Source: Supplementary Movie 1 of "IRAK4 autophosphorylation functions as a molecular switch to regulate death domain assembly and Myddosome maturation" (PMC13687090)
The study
The authors place living mouse EL4 cells on supported lipid bilayers carrying IL-1β and use two-colour TIRF microscopy, which images close to the bilayer, to follow signalling proteins joining the Myddosome (MyD88 plus IRAK family kinases). IRAK4 and IRAK1 each have a death domain and a kinase domain.

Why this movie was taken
It compares full-length IRAK4 with IRAK4 lacking its kinase domain. Cells lacking MyD88, IRAK4 and IRAK1 (3xKO) were given back MyD88, IRAK1-mScarlet and GFP-tagged IRAK4: full-length (top row) or kinase-domain-deleted ("IRAK4-Delta KinaseDomain", bottom row). Columns: IRAK4 and IRAK1 alone, in inverted grey (darker means more signal), then the merge (IRAK4 green, IRAK1 magenta). MyD88 is not shown. The clock runs from 0 to 600 s; the methods give one frame every 3 s. The length of the red scale bar is not stated.

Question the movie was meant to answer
How do IRAK4 and IRAK1 signals behave over time and relative to each other, and does this differ between cells with and without the IRAK4 kinase domain?

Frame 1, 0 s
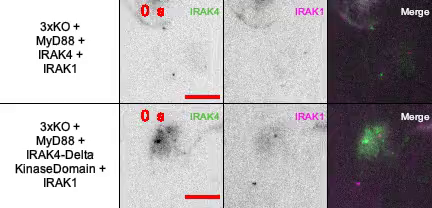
The Myddosome is the signalling hub built when IL-1 receptors on these T-cell-derived EL4 cells bind IL-1β, here displayed on the bilayer. From other work, the engaged receptors gather MyD88, whose death domains stack into an oligomer; IRAK4 docks onto it through its own death domain, and IRAK1 then docks onto IRAK4. IRAK4's kinase activity helps activate IRAK1, which becomes heavily phosphorylated and passes the signal on through TRAF6 towards NF-κB. Removing the kinase domain leaves IRAK4 its docking module, so the experiment can ask whether that domain also governs when IRAK1 joins and how long it stays.

Both rows are caught early in contact. The full-length cell is probably just touching down, as only a very faint diffuse IRAK4 haze marks its footprint, beside part of another cell at the field edge. The few IRAK4 puncta there have no clear IRAK1 partner. The kinase-deleted cell already presses a broader footprint onto the bilayer, with diffuse IRAK4 and a dense patch, but IRAK1 is mostly faint haze plus one punctum away from that patch. An isolated IRAK1 spot outside the footprint is probably not a Myddosome in this cell. The stronger IRAK4 signal could reflect closer contact or higher expression, so it says nothing yet about assembly.

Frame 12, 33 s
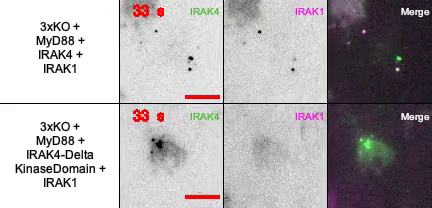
In the full-length cell, IRAK1 is joining IRAK4 assemblies that were already there, which fits stepwise docking. The lowest IRAK4 punctum had no visible IRAK1 at 0 or 6 s. IRAK1 is barely detectable there at 12 s, is clear by about 18-21 s, and both signals are strong now as the punctum drifts toward newer ones. A neighbouring IRAK4 cluster, evident from about 18 s, has grown bright but carries only faint IRAK1, so it may be at the earlier step. A punctum beside the edge cell also carries both proteins.

In the kinase-deleted cell, IRAK4 still assembles: several puncta are distinct by 6 s, and most crowd into one dense cluster by 18 s, probably because the mobile complexes meet and coalesce. None gains a matching IRAK1 punctum, although the diffuse haze suggests IRAK1 is present. Both initial IRAK1 spots vanish without becoming assemblies. The kinase domain may therefore promote IRAK1 recruitment or retention, but 33 s cannot exclude a delay.

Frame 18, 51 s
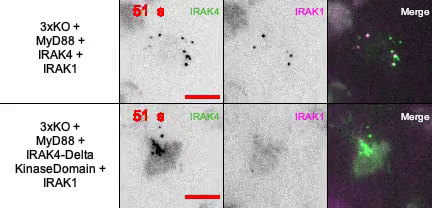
A second full-length IRAK4 assembly is now maturing by taking on IRAK1, which supports the earlier reading that it was waiting at the preceding step. The cluster evident from about 18 s carries only faint, fluctuating IRAK1 until 45 s, then becomes clearly positive by 48-51 s. Its lag is therefore longer than the lowest punctum's, suggesting that each complex recruits IRAK1 on its own schedule. The lowest punctum remains IRAK1-positive, so IRAK1 is retained there for at least 30 s. New IRAK4 puncta nucleate nearby, mostly still without clear IRAK1.

The kinase-deleted cell spreads, closing a gap in its footprint, and adds IRAK4 puncta beyond its upper margin while its dense cluster persists. That cluster dates from about the same time as the full-length one, yet holds no stable IRAK1; a faint speck at 42 s disappears by the next frame. IRAK4 assembly is evidently not what is missing. Defective IRAK1 capture or very brief binding now seems likelier than a short delay, though lower IRAK1 expression remains possible.

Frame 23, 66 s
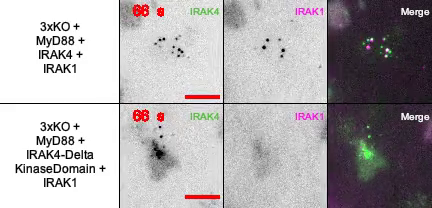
The full-length cell is moving its Myddosomes inward while continuing to load IRAK1. Puncta on opposite sides of the faint footprint converge, probably carried by actin flow. The left-hand puncta therefore likely belong to this cell, not to the edge cell as I suggested earlier. A third step-up occurs in the upper right, where IRAK4 present by 51 s gains weak IRAK1 at 60 s and still has it at 66 s. One left-hand assembly is unusual: its IRAK1 strengthens while IRAK4 stays faint. IRAK1 may keep accumulating on little IRAK4 or outlast departing IRAK4; this interval cannot separate the two. Several IRAK4 puncta still lack clear IRAK1.

The kinase-deleted cell has stopped spreading and pulls in its upper right margin, while its IRAK4 cluster persists and tightens. Two IRAK4 puncta above it also last throughout without IRAK1. Faint IRAK1 specks around 57 s do not endure, so stable IRAK1 capture still fails despite long-lived IRAK4 assemblies.

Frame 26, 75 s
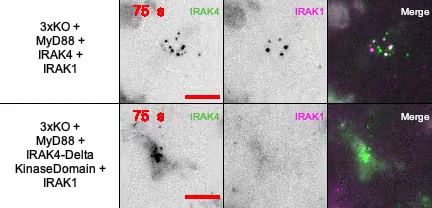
The full-length cell is now holding on to IRAK1 rather than adding it. All five IRAK1-positive assemblies persist as the puncta keep converging, and the upper-right one that loaded at 60 s remains dim. IRAK4 assembly continues: puncta near the centre are brighter and a new one appears at the far right by 72 s, none with clear IRAK1 yet. The unusual left-hand assembly still carries strong IRAK1 with only faint IRAK4, so IRAK1 retention apparently does not require IRAK4 to stay abundant, although whether IRAK4 left is still unresolved.

The kinase-deleted cell reshapes its contact, drawing in its lower footprint while extending towards the upper left and faintly to the right. Of its two outlying IRAK4 puncta, the upper dims abruptly by 69 s; the lower leaves its position after 72 s, as a punctum appears beside the main cluster, probably by moving inward. That cluster survives with no IRAK1 punctum. The thinning IRAK1 haze probably reflects looser contact.

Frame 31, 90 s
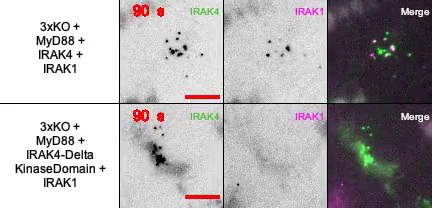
In the full-length cell, some complexes lose IRAK1 while IRAK4 stays, so retention is finite. The upper-right assembly, weakly IRAK1-positive since about 60 s, is nearly IRAK1-free at 90 s although its IRAK4 is undiminished. At left, a second punctum carries IRAK1 with modest IRAK4 at 84-87 s; by 90 s its IRAK1 is gone while weak IRAK4 remains, which fits release better than merging. Dissociation, bleaching or degradation could explain both losses. The lowest assembly, first to load, also dims in IRAK1 at 90 s, but no further than it did around 54-57 s, so this is probably fluctuation. The large right-hand assembly stays strong, and central IRAK4 puncta gather into a group carrying at most faint IRAK1.

The kinase-deleted cell keeps building IRAK4 assemblies without IRAK1. It withdraws its lower margin and extends a lobe rightward as its cluster lengthens. The upper outlying punctum brightens again at 84 s, so its earlier dimming was probably not disassembly; two more are distinct beside it by 90 s. The IRAK1 spot at 90 s lies outside this footprint.

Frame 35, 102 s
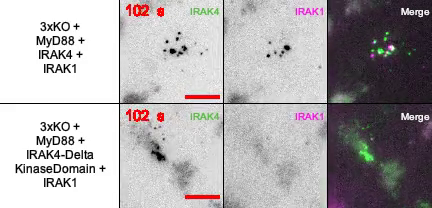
The full-length cell is both loading and keeping IRAK1. The central IRAK4 group, nearly IRAK1-free at 90 s, condenses into one bright assembly and shows a distinct IRAK1 spot by 99-102 s, so a delayed complex still recruits it. IRAK1 in the large right-hand assembly strengthens, through recruitment or merging of neighbours. The lowest assembly still carries IRAK1 from 93 s on, so its IRAK1 fluctuates rather than leaves. The upper-right assembly, by contrast, stays IRAK1-poor beside bright IRAK4. The lower left-hand assembly stays rich in IRAK1 with little IRAK4.

The kinase-deleted cell continues to gather IRAK4 without stable IRAK1. Its cluster draws in neighbouring puncta, while the bridge to the rightward lobe thins and is lost by 102 s, probably because that membrane lifts from the bilayer. IRAK1 haze in both parts suggests the protein is still available. A faint IRAK1 speck touches the cluster at 99 s but is gone by 102 s, which would suit failed retention, though one frame is barely above noise.

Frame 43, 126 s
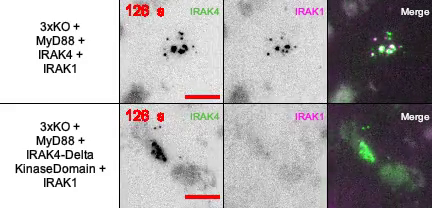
In the full-length cell, IRAK1 loading is spreading through the group. The central assembly, which first showed IRAK1 at about 99 s, carries it strongly by 111 s and keeps it. A far-right complex loads quickly: its IRAK4 is distinct by 108 s, IRAK1 is faintly there at 117 s and clear by 120-123 s. The upper puncta only sample IRAK1, with weak signal at 105-108 and 114-117 s that is gone by 120-126 s, as brief binding would give. The large right-hand assembly gains about half as much IRAK4 again while its total IRAK1 changes little and resolves into several spots, so it probably grows by taking in neighbours. The lower left-hand assembly, long poor in IRAK4, regains a distinct IRAK4 spot at 117 s and holds it, through fresh recruitment or fusion with an IRAK4-bearing neighbour. IRAK4 loss there is therefore not one-way.

The kinase-deleted contact enlarges its IRAK4 cluster into many separate puncta, so the complexes crowd without fully fusing. A new IRAK4 punctum beside the rightward lobe lasts from about 111 to 123 s, then fades by 126 s, without IRAK1. IRAK1 over the cluster remains broad haze at 111-117 s and then thins. The lobe spreads further as a thin sheet but stays separated from the cluster, so it could belong to a second cell.

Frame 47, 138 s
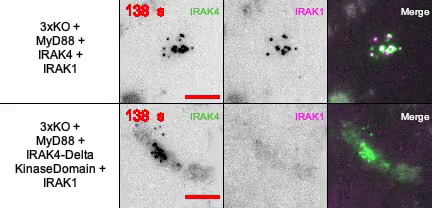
In the full-length cell, more complexes are completing the IRAK1 step. At the top of the group, two neighbouring IRAK4 puncta join by about 126-129 s, and the combined assembly shows IRAK1 at 129 s and a strong IRAK1 spot by 138 s. Coalescence may therefore help a complex become large enough to hold IRAK1, although one case cannot show cause. IRAK1 in the far-right punctum weakens at 129-132 s and recovers by 138 s. A left-hand IRAK4 punctum that was visible at 96-120 s and missing at 123 s returns from 126-129 s, again without IRAK1, probably after membrane lifting, so early and loaded complexes still coexist. The central assemblies crowd together, but their IRAK1 stays in several separate spots, which suggests packing more than full fusion.

The kinase-deleted cell re-forms contact between its cluster and the rightward lobe at 132-135 s, favouring one cell over two, although a narrower gap opens farther along by 138 s. The punctum beside the lobe is distinct again at 132 s, so its fading at 126 s was probably not disassembly, unless this is a new complex. Another IRAK4 punctum appears above the cluster at 129 s and persists. Even with IRAK1 haze along the renewed contact, none of these assemblies gains stable IRAK1, so poor contact alone is an unlikely explanation.

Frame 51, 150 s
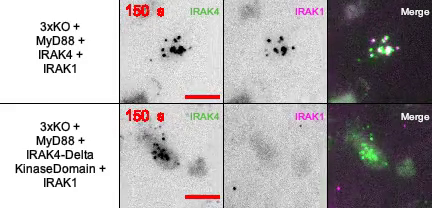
Full-length Myddosomes are changing the balance of their two kinases. The far-right complex, which loaded IRAK1 at about 120 s, gains still more of it by 144-150 s while its IRAK4 weakens only modestly at 150 s, so it becomes IRAK1-rich mainly by adding IRAK1. Loading also continues at the top of the group, where a second IRAK4 punctum gains IRAK1 at 144-147 s. In the lower left-hand assembly IRAK4 stays firm while IRAK1 dips at 144 and 150 s, too briefly to call release. IRAK1 in the central group condenses into fewer, larger spots, so some complexes may now be fusing. Assembly continues too: an outlying IRAK4 punctum appears at 141 s and lasts without clear IRAK1.

The kinase-deleted cluster spreads into more distinct IRAK4 puncta. The punctum above it did not persist steadily: it is missing at 141-144 s, then returns in nearly the same place, more likely through membrane lifting than disassembly. The rightward lobe compacts and separates again, leaving its link to this cell unsettled. An IRAK1 speck over the cluster at 144 s is gone by 147 s, and the sharper spots lie outside the footprint, so stable capture still fails.

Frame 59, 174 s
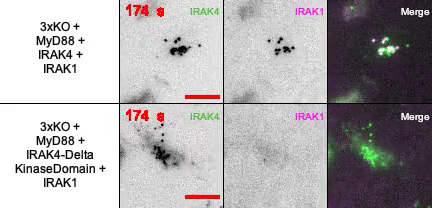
The full-length cell is drawing its peripheral Myddosomes into the central group while loading continues. The upper of the two left-hand complexes, whose site has shown IRAK4 on and off since about 96 s, first shows clear IRAK1 at 153-156 s, one of the longest lags so far. Its IRAK1 cannot be followed at 159-162 s, as both left-hand complexes move inward; they join the group by about 165-171 s with IRAK1 spots still distinct on that side. The lower one's IRAK1 brightens at 153 s, weakens around 159-162 s and returns. Central IRAK1 separates again into several spots by 174 s, which favours crowding over the fusion I suggested. The right-hand complex stays IRAK1-rich while its IRAK4 fluctuates between barely visible and moderate. Just beyond it, an IRAK4 punctum strengthens from about 159 s without clear IRAK1.

The kinase-deleted cell keeps its IRAK4 cluster and strengthens a row of puncta above it, again without stable IRAK1. A new upper-left punctum is bright at 159-165 s, then fades. The detached lobe almost disappears, probably by lifting. Faint IRAK1 haze stays beneath the cell, so the protein is still within reach, and the faint speck at 174 s is too brief to count as recruitment.

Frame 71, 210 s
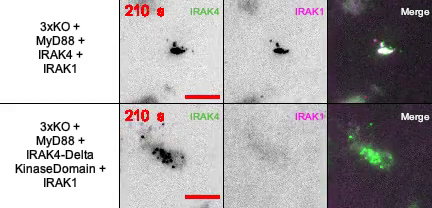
The full-length cell is consolidating its Myddosomes into one dense, IRAK1-rich body. The central IRAK1 spots, still separate at 174-180 s, close up by about 192 s and look nearly continuous by 210 s as the IRAK1-rich right-hand complex also joins. Inward transport probably packs them below optical resolution, so crowding and true fusion can no longer be told apart. The upper-left complex carries both kinases until about 198 s, then its IRAK4 fades while IRAK1 remains distinct at 204-210 s, another case where IRAK1 seems to outlast IRAK4. The bright outlying IRAK4 punctum at right weakens by 186 s without acquiring clear IRAK1, so not every assembly visibly reaches that step.

The kinase-deleted cell keeps its IRAK4 cluster as discrete puncta. Two puncta in the row above it are lost by 192 s, through inward movement, lifting or disassembly, whereas an upper-left one returns at 186 s and persists. None of these long-lived assemblies gains a stable IRAK1 spot, and only thin haze remains.

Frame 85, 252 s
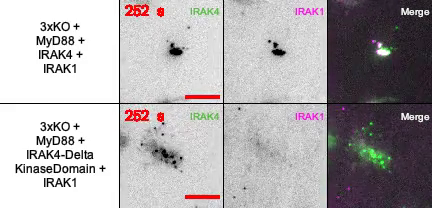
The full-length cell maintains its IRAK1-rich body while new IRAK4 assemblies keep appearing around it. The body draws together from an elongated to a rounder form by about 225 s, and both kinases stay strong, which fits continued inward packing of stable complexes. The upper-left complex keeps IRAK1 beside only weak IRAK4 for about 50 s; its IRAK1 dips at 237-243 s and is strong again at 252 s, so the dip was not release. Early assemblies remain IRAK1-negative: an IRAK4 punctum below and to the left of the body is bright from about 216 to 237 s, then becomes barely detectable by 243-252 s, through lifting or partial disassembly, and another appears at upper right by 243 s.

The kinase-deleted cluster loosens into more discrete puncta. Above it, one IRAK4 punctum persists throughout, a second joins by 237 s and another is visible at 252 s. IRAK1 forms only faint haze over these assemblies, with the sharp spots at 252 s outside the footprint, so more than four minutes of IRAK4 assembly make a simple delay in recruitment increasingly unlikely.

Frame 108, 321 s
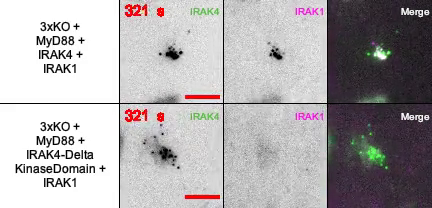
The full-length cell's dense body is loosening back into individual complexes. Its IRAK1, nearly continuous at 252-264 s, resolves into several bright spots by 288 s that remain distinct at 321 s, so at least part of the packing was crowding rather than irreversible fusion, probably relaxed as the inward pull eased. Two outlying IRAK4 puncta stay without lasting IRAK1. The left one, probably the punctum that dimmed at 243 s, is bright again from 264 s and drifts inward after about 280 s; the upper-right one is visible through most of the interval. In contrast, a spot rich in IRAK1 but poor in IRAK4 appears at upper right at 276 s, peaks at 282-285 s and fades as it moves in by about 303 s, so IRAK1 can gather where IRAK4 is hardly visible. The right edge of the body gains IRAK4 puncta from 276-288 s and weak IRAK1 by 306-321 s. At upper left, a spot still carries strong IRAK1 at 300-312 s and about half that at 315-321 s, by when its IRAK4 is undetectable; its identity is less certain around 282-297 s.

The kinase-deleted cell keeps its IRAK4 cluster, pulled tighter, with upper-left puncta persisting. The uppermost puncta fade by 288-297 s and puncta are visible there again by 309-321 s, either from membrane lifting or new assembly. IRAK1 remains haze with occasional single-frame specks, so stable capture still fails beyond five minutes.

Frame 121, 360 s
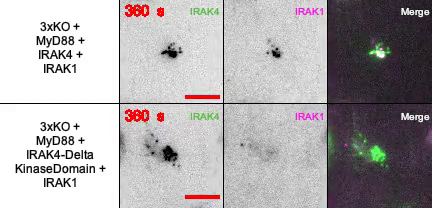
The full-length cell is packing its Myddosomes inward again while its IRAK1 becomes less abundant. Summed over its complexes, IRAK1 falls by roughly a third from about 300 to 360 s, whereas IRAK4 drops only slightly, so release, bleaching or degradation of IRAK1 is likely on top of any crowding. The upper-left spot, already IRAK4-free, loses most of its IRAK1 by 327 s apart from a brief return at 342 s, so IRAK1 there outlasts IRAK4 but does eventually go. The IRAK4 punctum approaching from the left meets the body by about 342-348 s and forms an arm. A clear IRAK1 spot marks the junction until 351 s, disappears at 354 s and is only weak at 360 s. IRAK1 is now concentrated in one dominant spot with weaker satellites, and the right-edge puncta remain IRAK4-dominated. The neighbouring cell at the field edge lifts or moves away by 348 s.

The kinase-deleted cell pulls its IRAK4 puncta into a nearly continuous cluster by 354-360 s, while its uppermost puncta fade and the upper-left group persists. One bright IRAK1 spot appears at the cluster's edge at 324 s but is gone by 327 s, as a very brief encounter would look. Even this dense IRAK4 captures no stable IRAK1, although haze shows some is still nearby, so crowding does not compensate for the missing kinase domain. A sharp IRAK1 speck at 354-360 s lies beside the upper-left puncta, without matching IRAK4.

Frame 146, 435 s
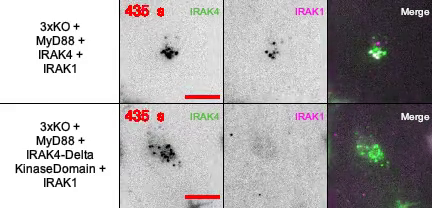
The full-length cell is redistributing a reduced amount of IRAK1 over several complexes as its Myddosome body becomes rounder. The dominant IRAK1 spot lasts to about 396 s, resolves into several by 411 s, and remains as separate bright spots at 435 s, so crowding had hidden individual complexes at 360 s. The summed IRAK1 does not recover as they separate, however, while IRAK4 stays nearly steady, so part of the IRAK1 signal is lost for good, by release, degradation or bleaching. The IRAK4-rich left arm is drawn into the body by 411-423 s, and IRAK1 now marks that side, either through late loading of the arm's complexes or rearrangement of loaded ones. The outlying upper-right IRAK4 punctum, seen on and off since 243 s, fades by about 420 s without clear IRAK1 in almost three minutes. A spot rich in IRAK1 with almost no IRAK4 appears above the body by 429-435 s, its origin unclear.

The kinase-deleted cell relaxes its dense cluster into discrete IRAK4 puncta from 372 s, so its packing was also reversible. An upper-left punctum is bright at 423 s but gone by 435 s, through lifting or disassembly. IRAK1 forms faint haze beneath the cell; a weak speck recurs over the cluster at 411-417 s and is gone by 420 s, and one near the upper-left puncta at 411 s is also brief. After seven minutes, stable capture still fails.

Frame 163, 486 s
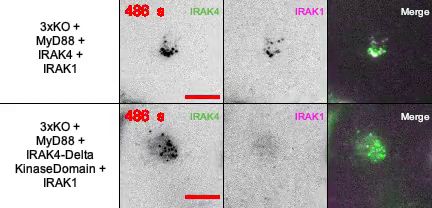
The full-length cell now has Myddosomes with clearly different kinase balances. The main body, flattening towards a crescent, stays rich in IRAK4 with several IRAK1 spots. Above it, the IRAK1-rich spot seen at 435 s is joined by others from about 447-453 s, forming a loose row by 486 s with only weak IRAK4. These may be older complexes in which IRAK1 has outlasted much of the IRAK4, now spreading out of the pack, although newly contacting membrane could also have brought loaded complexes into view. Since IRAK1 spots remain distinct here, bleaching has not exhausted that signal.

The kinase-deleted cell keeps assembling or revealing IRAK4 puncta: a row at its upper margin is distinct at 444-453 s, then mostly fades by 462-468 s as the contact becomes rounder, through lifting, inward movement or disassembly. The main cluster holds many discrete puncta within a broader IRAK4 haze. IRAK1 haze lies beneath them through 486 s. Sharp IRAK1 specks at 450 and 483 s each last a single frame and match no IRAK4 punctum, so available IRAK1 is still not stably captured after eight minutes.

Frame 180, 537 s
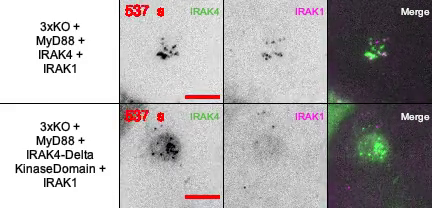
The full-length cell is separating its Myddosomes into groups with different kinase balances. The crescent breaks up as complexes on its right spread apart by 528 s, while IRAK4 stays concentrated in the left clump. IRAK1 becomes strong among the right-hand complexes by 519-528 s but then dims, so late loading, rearrangement or a brief change in contact all remain possible. IRAK1 in the left clump ends weaker relative to IRAK4. The upper row keeps its IRAK1 spots throughout. Its middle spot has shown almost no IRAK4 since it came into view at about 429 s, so it either lost IRAK4 before then or holds IRAK1 on very little IRAK4; departure itself was not seen there. A neighbouring cell presses back onto the bilayer with at least one dual-positive spot.

The kinase-deleted cell rounds its contact and retains its dense IRAK4 cluster, while lower-left puncta become distinct by 504 s and persist. IRAK1 remains thin haze, with a faint speck over the cluster only at 492 s. The sharp IRAK1 spots at 495 and 537 s lie at or beyond the margin without matching IRAK4, so stable capture still fails near nine minutes.

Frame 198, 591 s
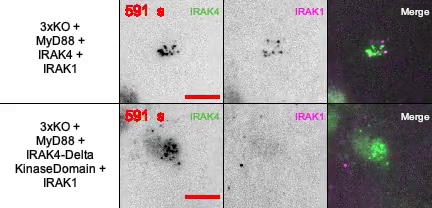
The full-length cell keeps its IRAK1-loaded Myddosomes to the end of the recording. The left clump and right-hand complexes draw closer together, probably through renewed inward pull. Their IRAK1 spots thin out around 555-573 s but are distinct again by 582-591 s, so the dimming at 537 s was not lasting release. In the upper row, IRAK4 has faded almost completely by 591 s while two IRAK1 spots remain, which again suggests that captured IRAK1 can outlast IRAK4, although their exact identity through the row is hard to follow.

The kinase-deleted cell stretches its rounded contact from upper left to lower right by 555-573 s. Its lower-left IRAK4 puncta give way to haze, through inward movement, lifting or disassembly, while the dense cluster persists and a punctum stands out at the lower-right tip. IRAK1 stays faint haze; the sharp spot at 591 s lies outside the footprint. Stable capture thus fails for nearly ten minutes, but this comparison cannot separate lost catalysis from a lost structural role, or exclude differences in IRAK1 level.

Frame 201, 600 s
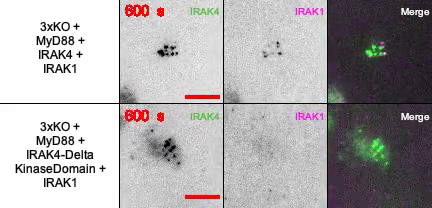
The full-length cell ends the recording with IRAK4-rich Myddosomes still holding IRAK1, although not at every site. Its right-hand IRAK4 complexes remain distinct beside the dense left clump, and IRAK1 persists at both the left and right ends. In the upper row, the left IRAK1 spot fades by 597-600 s, while the right one stays IRAK1-rich with little IRAK4. IRAK1 can therefore outlast most IRAK4 signal, but not indefinitely at every complex; release, bleaching or lifting could explain the loss.

The kinase-deleted cell tightens its main IRAK4 cluster into a narrower set of discrete puncta as the surrounding haze thins. A punctum to its left appears at 594-597 s and is gone by 600 s, whereas the upper-left one persists. None gains matching IRAK1, and the sharp spots come and go outside the footprint. In these two cells, the kinase domain is dispensable for IRAK4 assembly but apparently needed for stable IRAK1 capture, by catalysis or structure.

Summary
IL-1β on the bilayer engages IL-1 receptors; from other work, these nucleate a MyD88 oligomer that IRAK4 joins before IRAK1 (PMC8105725). In the full-length cell, IRAK4 puncta usually form first and several then take on IRAK1, each after its own lag: one at 12-21 s, another at 48-51 s, the central group from 99 s, a far-right complex at 117-123 s and a left-hand one at 153 s. Inward movement, probably actin-driven, packs these Myddosomes into a dense body by about 210 s. The body loosens by 288-321 s, repacks by 360 s and separates again later, while new IRAK4 puncta keep appearing. IRAK1 persists to 600 s, but its summed signal peaks near 170 s and falls to about a quarter, while IRAK4 keeps about 60%. In the kinase-deleted cell, IRAK4 assembles just as early, crowding into a cluster by 18 s that lasts to 600 s. IRAK1 stays as haze beneath it, with specks that mostly last one frame and no stable matching puncta. IRAK4 assembly therefore proceeds without the kinase domain, while IRAK1 capture visibly fails.

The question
The movie answers partly. The contrast is clear for these two cells. Between about 46 and 69% of full-length IRAK4 puncta carry an IRAK1 peak at any stage, against at most 3% in the kinase-deleted cell, little different from nearby points without IRAK4. Some full-length puncta never visibly load. The movie does not show why capture fails. Deletion removes catalysis and structure together, IRAK1 haze does not measure expression, binding shorter than the 3 s interval could be missed, and MyD88 is not shown. A companion movie with IRAK4-K213A/K214A, described as testing kinase activity, also shows IRAK4 puncta over IRAK1 haze in sampled frames, which points towards catalysis. In macrophages stimulated through Toll-like receptors, however, inhibiting IRAK4's kinase made Myddosomes more stable (PMC6166714), so cell type or assay may matter. One cell per condition gives no measure of variation.

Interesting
First, at some sites IRAK1 outlasts IRAK4: in the upper-left complex IRAK4 halves at about 200 s while IRAK1 stays strong on and off to about 312 s, then goes by 327 s. Other spots, at 276-303 s and from 429 s, are IRAK1-rich with hardly any IRAK4 from when they appear. Yet over the whole cell IRAK1 falls further than IRAK4, so this is not the general rule. Moderately sure of these sites, unsure of the mechanism, since bleaching, lifting or fusion could mimic it; single-complex tracking with swapped tags and bleaching controls would test it.

Second, IRAK1 loading lags vary from roughly 10 s to nearly a minute, and one outlying punctum stays IRAK1-free for almost three minutes. In earlier work with MyD88 tagged, IRAK1 arrived 41 ± 38 s and IRAK4 14 ± 12 s after MyD88 puncta appeared (PMC8105725), a similarly broad spread. Loading may require enough IRAK4 or a slow activation step; one pair of puncta gained IRAK1 as they merged at 126-129 s. Fairly sure of the variation, unsure of its cause; calibrated IRAK4 counts at IRAK1 arrival, with and without a kinase inhibitor, would help.

Third, complexes pack and loosen reversibly in both cells (360 versus 600 s), so the kinase domain is probably not needed for this movement. Fairly sure of the packing; the actin role is a guess, testable with actin imaging and latrunculin.

